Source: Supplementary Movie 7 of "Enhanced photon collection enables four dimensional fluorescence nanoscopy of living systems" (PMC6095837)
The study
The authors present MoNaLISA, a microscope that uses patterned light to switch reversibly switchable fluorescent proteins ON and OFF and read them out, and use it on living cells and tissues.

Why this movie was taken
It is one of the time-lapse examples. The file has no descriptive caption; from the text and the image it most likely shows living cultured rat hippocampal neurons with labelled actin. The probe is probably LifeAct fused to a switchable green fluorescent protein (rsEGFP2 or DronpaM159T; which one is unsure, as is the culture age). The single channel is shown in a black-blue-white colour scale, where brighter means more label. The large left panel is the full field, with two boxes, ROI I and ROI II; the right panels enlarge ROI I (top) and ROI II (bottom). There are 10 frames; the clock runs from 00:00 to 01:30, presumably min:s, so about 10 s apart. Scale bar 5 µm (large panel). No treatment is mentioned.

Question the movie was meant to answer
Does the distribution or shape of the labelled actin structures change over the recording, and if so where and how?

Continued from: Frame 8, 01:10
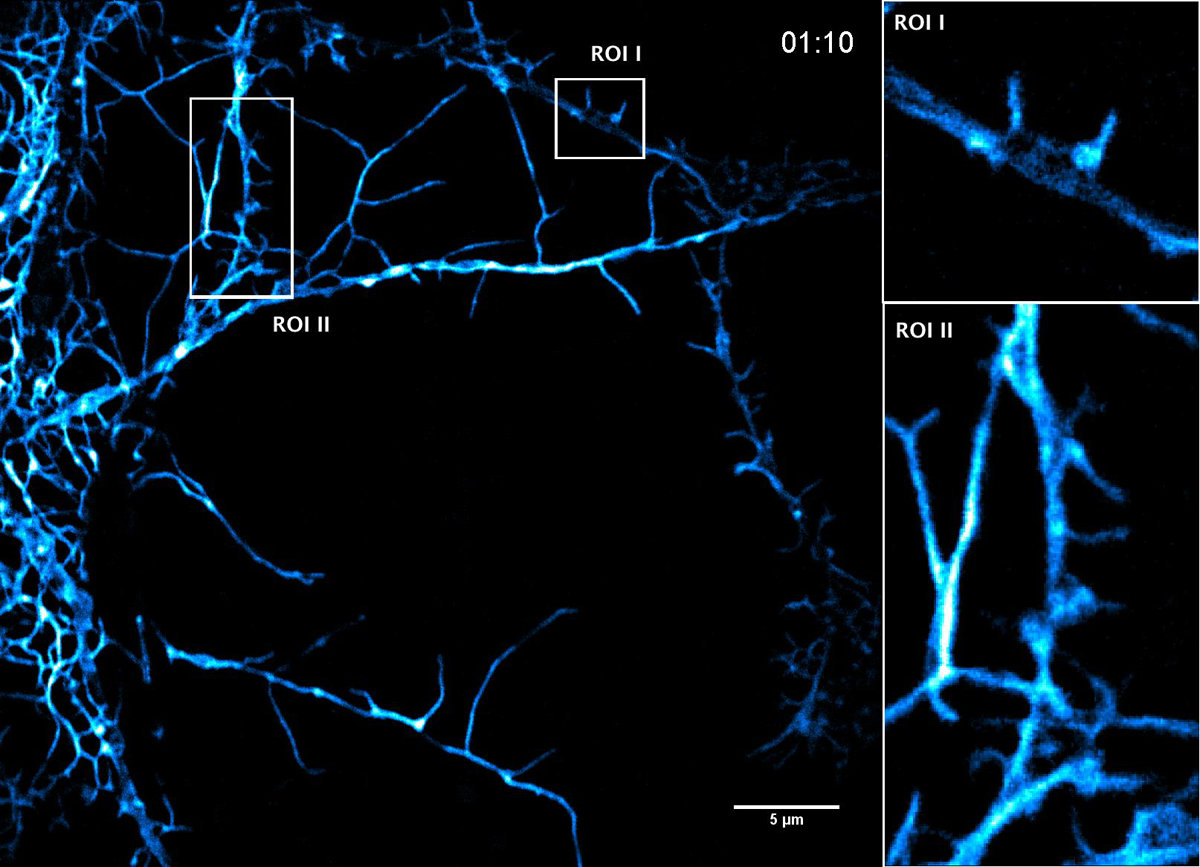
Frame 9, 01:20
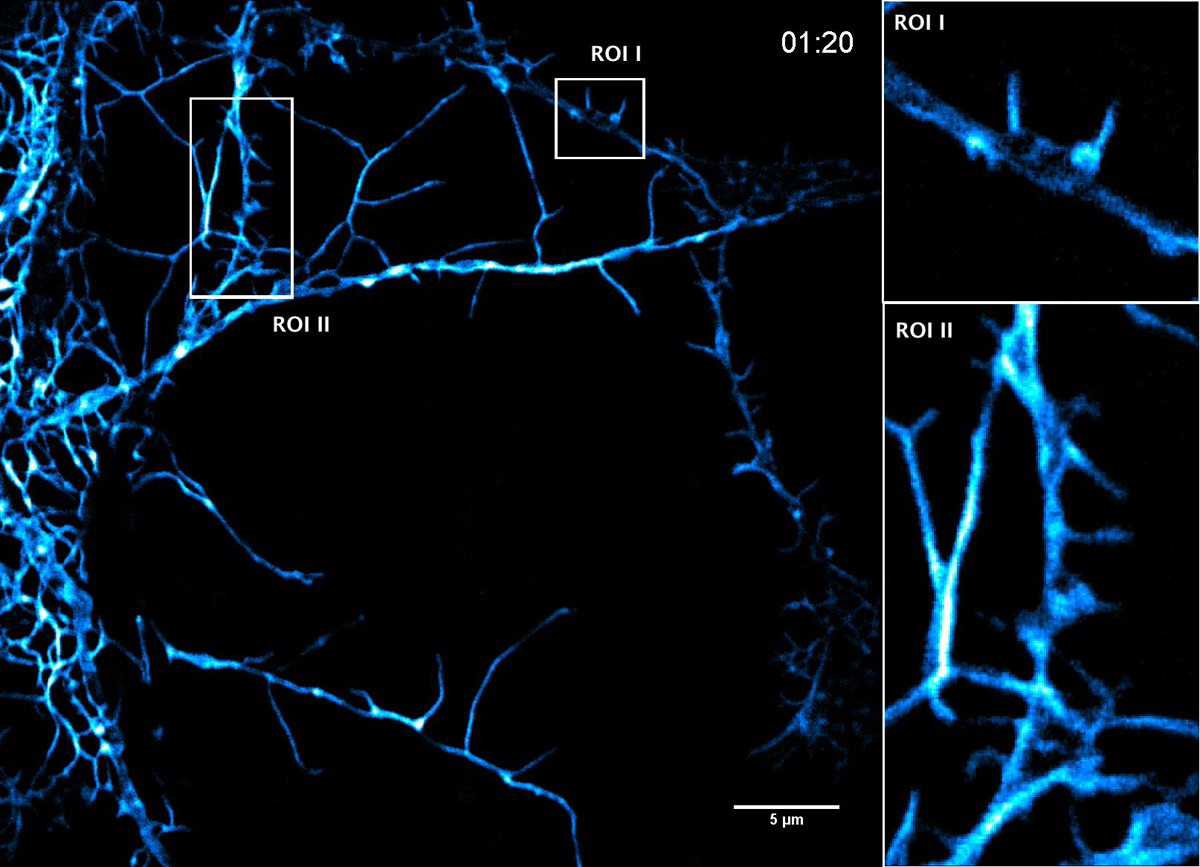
The neurite in ROI II keeps reshaping its side protrusions, and this time with little net growth. The short filopodium above the swelling straightens and gains actin in its outer half but hardly lengthens, so its fast extension has slowed. The uppermost forked filopodium draws its splayed tip into a brighter, more compact hook about 0.2 µm closer to the neurite; its actin therefore probably folded or was pulled inward rather than simply being lost. The filopodium below it straightens at the same length, while its root becomes tapered and an actin-poor slit deepens between that root and the neurite. Farther down, the arched process loses its rounded bend and now appears as a thinner, diagonal strand, again favouring fluctuation over growth. The swelling's dim zone darkens further, as if actin continues to clear from its inner side, while it keeps its fine point.

In ROI I, the actin patch on the neurite condenses into a compact spot but still produces no filopodium. The knob's head stays at its reduced brightness while the stalk extends further and thins toward its tip. The long neurites remain in place.

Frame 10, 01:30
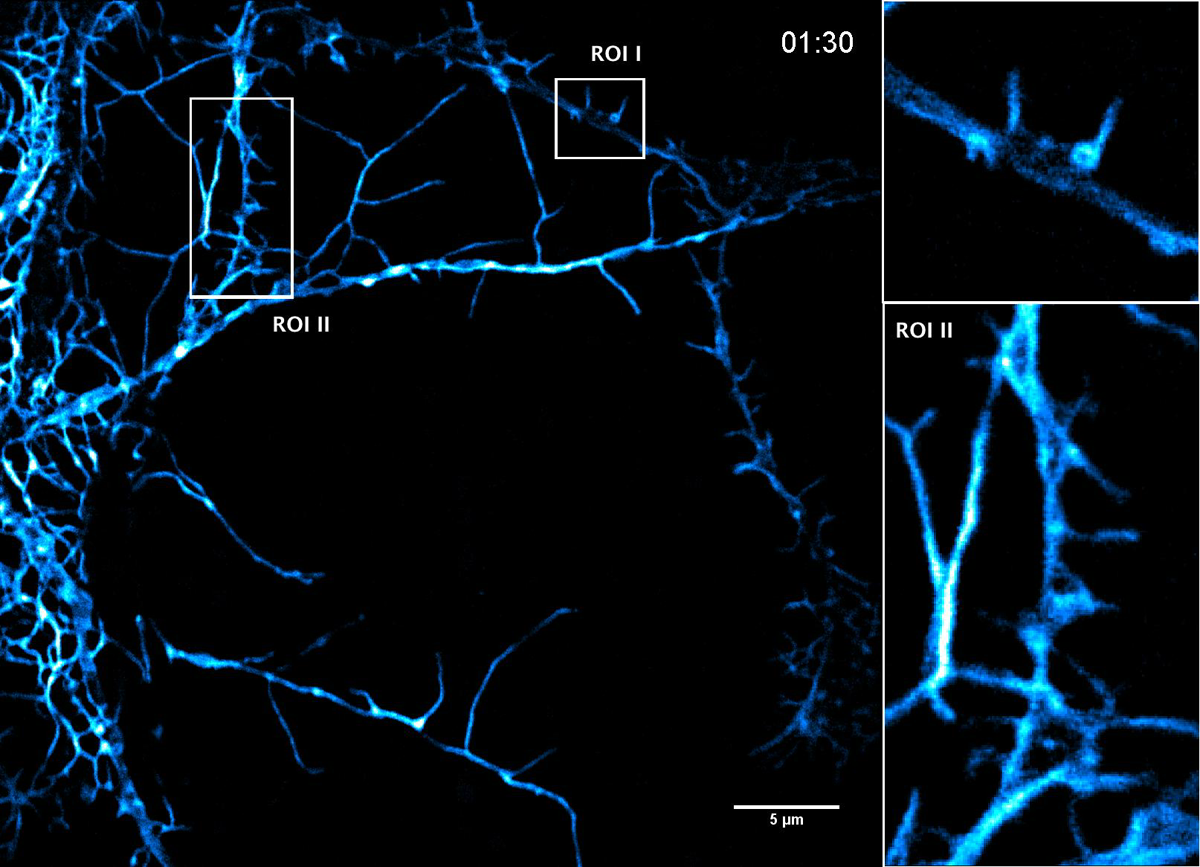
The neurons end the recording still rearranging actin inside small protrusions. In ROI II, the swelling's inner side finishes hollowing out: the zone that had been dimming since 00:40 is now an actin-free gap about 0.3 µm wide between a thin upper arm and a dense base. Its network probably cleared locally while filaments persisted around the edge, although a lift in height could also lower signal there. The uppermost forked filopodium loosens from its compact hook into two faint prongs, so that inward folding was transient. The short filopodium above the swelling gains about another 0.1 µm and the longer one nearly keeps its length. On the other side of the strand's junction, a small filopodium also reaches about 0.1 µm further.

In ROI I, the actin patch spreads from a spot into a lobed shape with a slight nub on the neurite's lower side. This could be an early protrusion, but no filopodium has formed. The knob keeps its round head, and the faint tip of its extension reaches a little further.

Over 90 s, actin shape and distribution therefore change mainly in individual protrusions. Forks, hooks and finger shapes reverse, but some changes last: ROI I loses its lower filopodium and the knob's stalk lengthens, while ROI II gains a filopodium twice its starting length and a hollowed swelling. The main neurites hold their layout.

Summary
The neurons, probably hippocampal, combine a persistent arbor with side protrusions that remodel within seconds. Filament assembly, flow and disassembly known from other neurons probably drive this, although LifeAct, the probable probe, shows actin but not its turnover.

In ROI I, the lower filopodium advanced to about 1.0 µm by 00:10–00:20, lost its shaft by 00:30, left only specks at 00:40 and was gone from 00:50. An actin patch built up near its base from 00:30 and peaked at 01:10–01:20, without forming a new filopodium by 01:30. The knob's head dimmed, most clearly at 01:00, and stayed dim, while its extension grew about 0.3 µm.

In ROI II, the swelling changed outline repeatedly while actin cleared steadily from its inner side from 00:40, leaving a gap by 01:30. Two filopodia above it lengthened: the upper one by about 0.2–0.3 µm, mostly before 00:40, and the lower one from roughly 0.5 to 1.1–1.2 µm, mostly between 00:50 and 01:10. The main neurites kept their layout, but the bright strand's upper junction shifted about 0.15 µm toward its neighbour.

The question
Yes: actin shape and distribution change, mainly in filopodia and spine-like protrusions. In ROI I, compare 00:20 with 00:50 for filopodium loss, and 00:00 with 01:30 for the longer knob extension. In ROI II, compare 00:00 with 00:40 for the upper filopodium, 00:50 with 01:10 for the lower one, and 00:20, 00:50 and 01:30 for the swelling's hollowing. Some shapes reverse, but these changes persist to the end.

The movie answers clearly whether and where change occurs, but only partly how. A single plane cannot always separate growth from movement into focus, and 10 s steps may miss faster events. Overall brightness falls only about 6%, so bleaching alone cannot explain the local losses.

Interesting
1. An actin patch builds near the base of ROI I's filopodium just as that filopodium loses its shaft (from 00:30), then brightens at 01:10. Retained nucleators or recycled actin might make this a reusable initiation site; in other neurons, patches usually precede filopodia (PMC4381785). Confidence in the patch is high, but low in a causal link. Longer imaging with Arp2/3 or formin markers, plus inhibitors, could test it.

2. The ROI II swelling hollows gradually from 00:40 to 01:30 while its outer part stays bright. Actin may be clearing around an organelle, or the network may be reorganising into a ring. Confidence is high for the pattern and low for the cause. Three-dimensional imaging with membrane and organelle labels would separate this from a height change.

3. The upper end of ROI II's bright strand moves closer to the neighbouring neurite, mainly between 00:50 and 01:10, narrowing an actin-poor loop already present at the start. Adhesion could be zippering two processes together, as reported for cultured olfactory axons, where adhesion competes with tension (PMC5478281), or tension could be shifting a branch point. Confidence is moderate that it moves and low about the mechanism. Two-colour membrane labelling, adhesion blockade or laser cutting could distinguish these.

